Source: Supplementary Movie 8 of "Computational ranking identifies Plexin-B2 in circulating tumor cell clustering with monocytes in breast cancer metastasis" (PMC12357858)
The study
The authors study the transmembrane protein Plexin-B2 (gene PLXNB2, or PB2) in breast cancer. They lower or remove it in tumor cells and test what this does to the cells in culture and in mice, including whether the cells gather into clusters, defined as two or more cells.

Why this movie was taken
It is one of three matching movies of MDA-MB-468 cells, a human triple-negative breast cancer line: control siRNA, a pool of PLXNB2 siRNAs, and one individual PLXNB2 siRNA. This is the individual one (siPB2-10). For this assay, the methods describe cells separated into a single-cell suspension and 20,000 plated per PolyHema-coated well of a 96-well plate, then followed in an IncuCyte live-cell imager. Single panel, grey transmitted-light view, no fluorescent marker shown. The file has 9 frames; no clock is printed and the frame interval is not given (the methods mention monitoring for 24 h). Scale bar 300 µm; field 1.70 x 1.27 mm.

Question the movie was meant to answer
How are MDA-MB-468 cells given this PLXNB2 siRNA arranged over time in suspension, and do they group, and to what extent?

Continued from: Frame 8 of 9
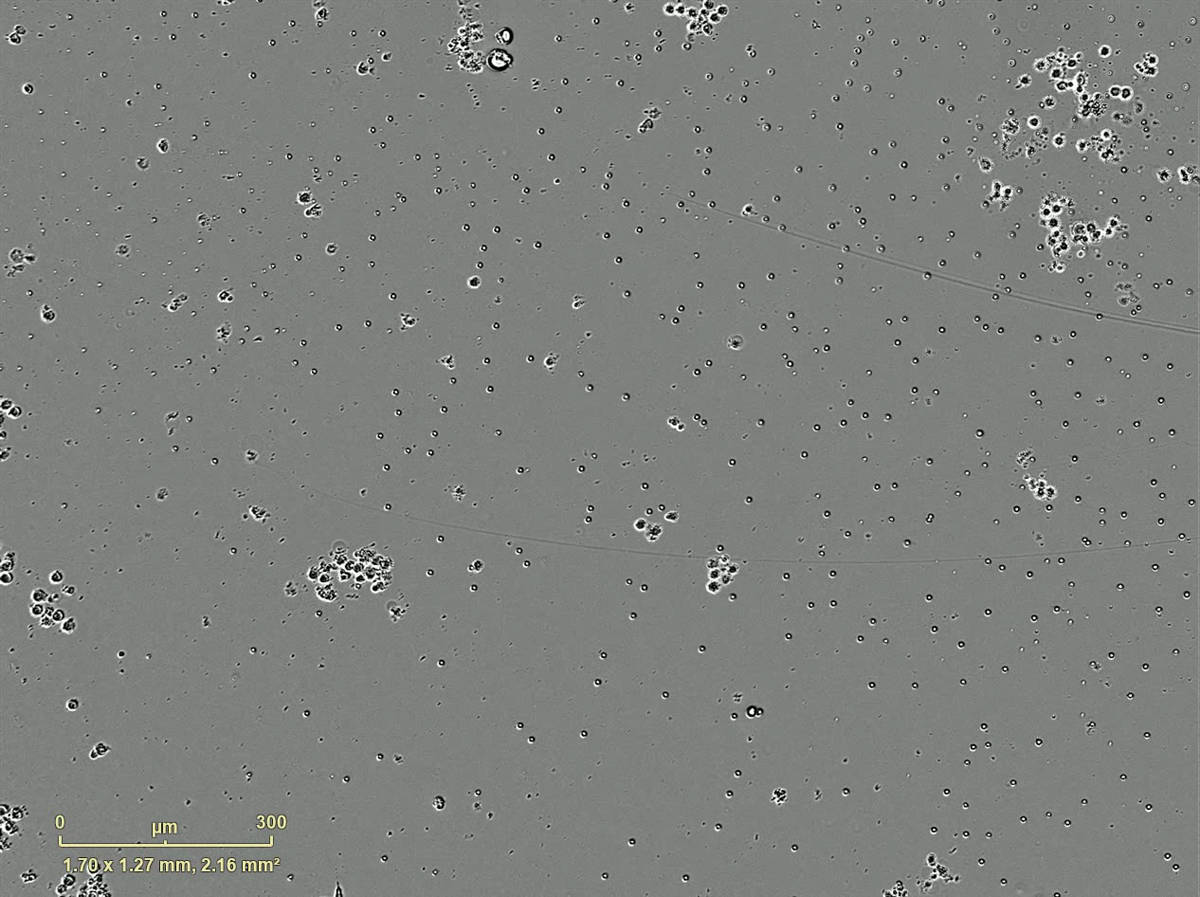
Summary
Held off a non-adhesive coating, these MDA-MB-468 cells stay rounded and can gain lasting hold mainly on one another, or on surface flaws. Drift probably supplies the encounters, and surface adhesion probably retains some of them. In frame 1 roughly 400 cells lie as singles, pairs and small groups. By frame 2 drift has thinned the starting crowd, made loose strings and patches, and left a patch in the opposite corner that then stays there to the end. Frame 3 is mainly repacking into knots of five to ten; groups of five or more become commoner in frame 4, and by frames 5–6 several hold about 10–14. Frames 7 and 8 bring transport and loss: cell-covered area falls by about half from frame 6 to frame 8, and by more outside that corner. The largest free group in frame 8 shows about 20 bodies but only about 14 cells' worth of area. Members keep separate round outlines, so compaction is not evident. Departure, death and joining cannot be separated. Frame 9 repeats frame 8, and real times are unknown.

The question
Largely answered for this well. Cells given this PLXNB2 siRNA still group, but modestly: single bodies fall from about 44% of cell area to 25–33% in frames 4–8, free groups rarely pass a dozen cells, and the larger stationary patch is probably held partly by the plate. In the matching control-siRNA movie, cells start similarly scattered but build rafts approaching 200 cells; groups of ten or more hold about 60% of cell area from frame 4 on, and singles fall to about 10%. The pooled-siRNA movie lies between, with largest groups near 40. This ordering fits weaker clustering after knockdown. It is not proof: this well starts with about 20% fewer cells in view than the other two and loses more than half of them, whereas the control gains cells by drift. Fewer neighbours means fewer encounters even with unchanged adhesion. These are single fields, and knockdown is not visible; replicate wells and density-matched counts are needed.

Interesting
First, groups grow without visible compaction, but so do the control rafts, whose members also keep round outlines. Looseness is therefore probably normal for this line, not a knockdown effect: other work finds MDA-MB-468 spheroids loosely adhered despite E- and P-cadherin, with slight vimentin (PMC13116449). What differs here is group size. Knockdown could lower the chance that a contact holds, or simply leave fewer living cells to meet. Counting how often touching pairs separate, in rapid imaging at matched density, with siRNA-resistant Plexin-B2 as rescue, would tell these apart.

Second, granular bodies become prominent and cells disappear late, more than in either matching movie. Detachment-induced death is plausible and might be greater because small groups protect less, or because knockdown or this siRNA harms cells directly; outflow could also explain the loss. I am moderately sure some cells are dying, though focus has shifted. Add annexin V, a viability dye and whole-well imaging, then a caspase inhibitor. DNase would test whether released DNA bridges cells.

Third, the corner patch stays from frame 2, and several other groups from frame 5, while free cells move. One is beside a faint line on the plate. Local attachment could seed clusters independently of suspension adhesion. I am fairly sure of their persistence, less so of anchoring. Gentle agitation, integrin blockade and fresh coating would test it.

